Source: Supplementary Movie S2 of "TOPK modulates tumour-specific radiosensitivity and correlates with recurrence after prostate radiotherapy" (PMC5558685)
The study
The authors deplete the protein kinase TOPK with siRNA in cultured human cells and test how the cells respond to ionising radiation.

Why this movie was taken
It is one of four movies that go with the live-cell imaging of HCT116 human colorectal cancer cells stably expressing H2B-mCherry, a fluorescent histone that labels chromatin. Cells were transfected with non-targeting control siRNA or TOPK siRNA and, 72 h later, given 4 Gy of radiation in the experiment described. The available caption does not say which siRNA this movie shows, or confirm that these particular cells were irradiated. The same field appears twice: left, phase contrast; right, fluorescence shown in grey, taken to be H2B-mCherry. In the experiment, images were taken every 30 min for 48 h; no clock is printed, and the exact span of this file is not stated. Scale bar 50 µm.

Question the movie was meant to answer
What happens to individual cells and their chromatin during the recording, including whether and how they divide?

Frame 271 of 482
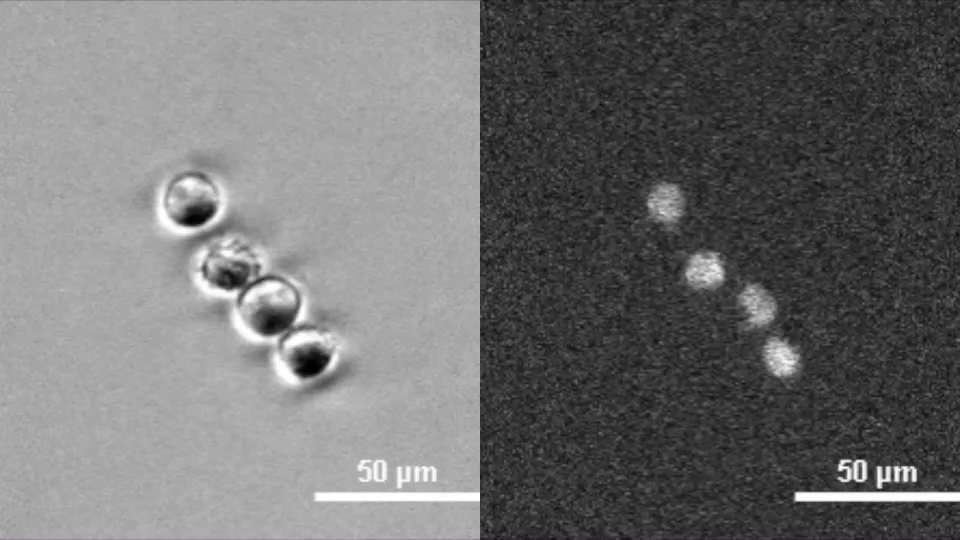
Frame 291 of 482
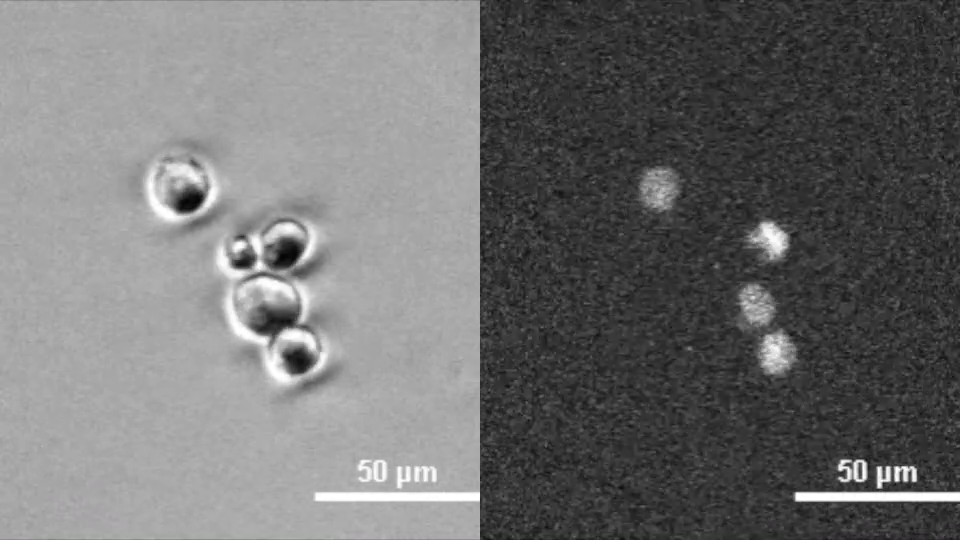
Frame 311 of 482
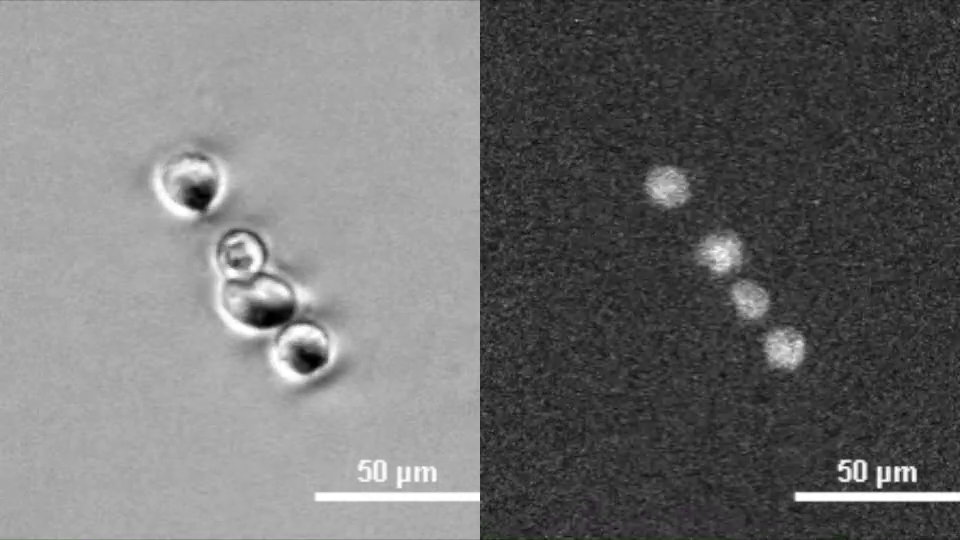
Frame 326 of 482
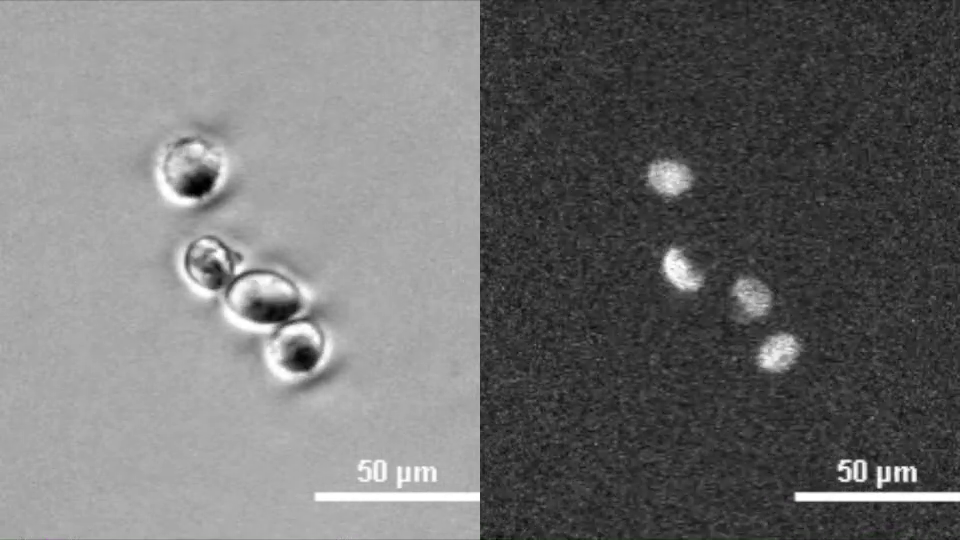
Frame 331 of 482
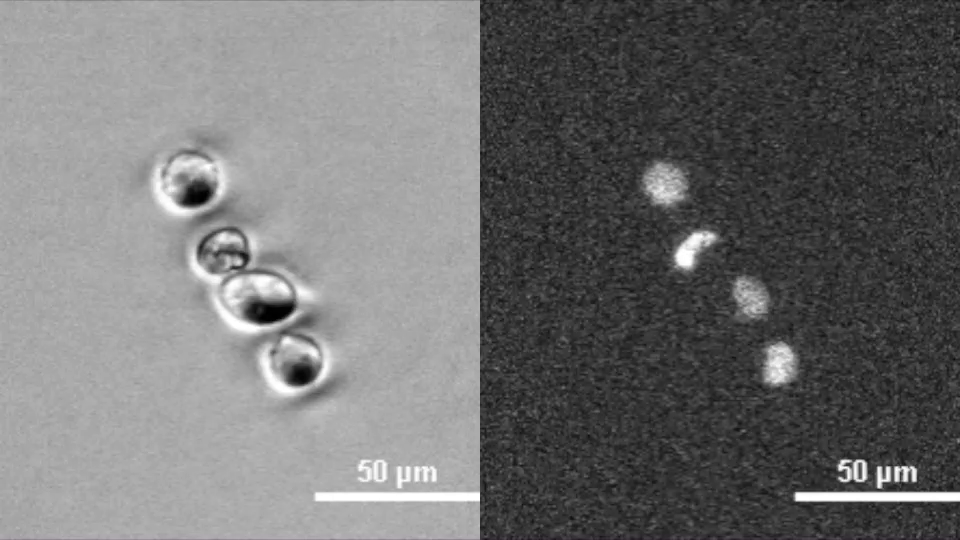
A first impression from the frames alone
One undivided daughter overfills its nucleus with H2B. Frames: the nucleus is dim to about frame 302, brightens through 311-385, and is partly saturated from about 398. It stays one broad, smooth mass with no plate or segregation. The notes put the rise at more than threefold, to at least about 1.9 times the mother's level before mitosis, while the elongated cousin gains only about a quarter, so illumination is an unlikely cause. Inference: one S phase should only restore the mother's level, so this suggests endoreplication, mitotic bypass, or continued reporter synthesis during a long G2. Saturation makes the rise a lower limit and could hide condensation.

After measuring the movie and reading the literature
Undivided daughter cell more than triples its histone
In one irradiated cancer cell family, one daughter stayed whole for 40 hours and filled its nucleus with more labelled histone than its mother had held, but other dividing cells show that this label does not follow DNA closely, so the DNA itself need not have over-replicated.

The test that would decide the matter, DNA content or an S-phase marker in this cell, cannot be run on these files. The nearest substitute, asking whether the label follows DNA in dividing cells, was run and came out against the ploidy reading.

The observation itself is real, in one of four first-generation daughters. The legend says these are TOPK-depleted, irradiated cells imaged every 15 minutes; the file holds 193 distinct images, 48 hours. The upper founder held about 183 thousand units of nuclear H2B-mCherry and divided at about 7.5 hours. One daughter collapsed. The other stayed round at 110 thousand until about 28 hours, then brightened steadily. It reached 1.4 times its mother and 2.3 times its own baseline with almost no clipping, and at least about twice its mother, clipped, by the end. No plate or segregation appears. Background, noise and the other nuclei do not rise in step. One unexplained 12% step in the other founder sets the size of error to expect.

Cause is untested. A single S phase should double the label and stop; here the rate increased through the doubling point and an exponential fits best. The normally dividing movie S4 shows how loosely this reporter follows DNA. There one cell divided with about 100 thousand units although its mother had about 200, and four cells about to divide held 1.4 times, not twice, what their two mothers held. Three of four divided below their mother's level; one was slightly above. Label per genome therefore varies about twofold within one family. In the main movie a cousin also drifted past its own mother by about 1.3 times. I favour a non-dividing cell that raised and stored its reporter. The chief evidence against is that both founders stayed flat for about seven hours, so delay alone is not enough. Nuclear area grew modestly, which leaves endoreduplication possible at roughly one in six.

None of the three other movies opened repeats the strong overfill, and only S4 allows the comparison. Without control siRNA or unirradiated movies, no link to TOPK or radiation can be made.

The paper does not report it: the caption describes dying daughters, and Figure 3A follows only the first daughter to divide, die or become multinuclear. Damage- or cyclin-driven mitotic bypass is established with proper markers (PMC7619399, PMC12316910). What remains is a well-measured single case and a caution against reading ploidy from this reporter.

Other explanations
1. Endoreduplication or re-replication without mitosis, about 18%. For: label at least twice the mother's; no mitosis; nuclear half-maximum area 1.2x the mother's at 36 h (volume about 1.3x, late values inflated by clipping), so label concentration rises only modestly. Against: label is a poor DNA proxy in S4; no steps or plateau; outline does not enlarge.
2. Early death, staining or autofluorescence of a stressed cell, about 6%. Against: smooth expanding nucleus, intact outline, unlike the shrunken sister.
3. Change of optics, focus or display contrast, about 3%. Against: C, D, background and noise do not follow. For: an unexplained 12% step in mother B.
4. Late mitotic arrest hidden by saturation, about 3%. Against: round, broad nucleus throughout; condensation conserves total.
5. Fusion or engulfment: not seen; all four nuclei stay accounted for through the rise.

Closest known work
Nearest opened: PMC7619399, U2OS cells with cyclin E bypass mitosis and endoreduplicate, shown with FUCCI plus H2B. Same: no condensation, cycle continues undivided. Differs: cell-cycle state proven; trigger is cyclin E; ours follows a completed mitosis and has no phase marker.
PMC12316910 (opened): G2 DNA damage makes cells bypass mitosis to a tetraploid G1 arrest; also uses HCT116. Differs: FUCCI evidence, no total-H2B claim in passages read.
PMC5558685 (source, opened): same movie; fates only.
PMC6123973 (abstract only): live DNA content by Hoechst, the measurement missing here.
PMC8293446 (abstract only): endogenous H2B type 1-K accumulates in senescent fibroblasts with persistent DNA damage; related but another protein and cell type.
Left as new: only the single-cell time course of a reporter passing the mother's level; not a demonstrated mechanism.

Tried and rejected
Saturation as the cause: rejected, 1.4x mother with at most 1.4% clipped. Repeated frames: collapsed to 193 timepoints. Lamp or display drift: rejected at this size; a 12% step in mother B remains unexplained. One S phase with plateau: worst fit. Total H2B as a DNA proxy: tested on S4 and failed. Nuclear area and outline as ploidy tests: too noisy or clipped. My earlier statement that both founders were flat and that S4 cells all stay at or below the mother was too strong and is corrected. Lineage was followed by eye with overlaps; which of the two sisters this is before about frame 155 is inferred, but both have the same mother. S4 nuclei touch, so watershed totals are approximate.

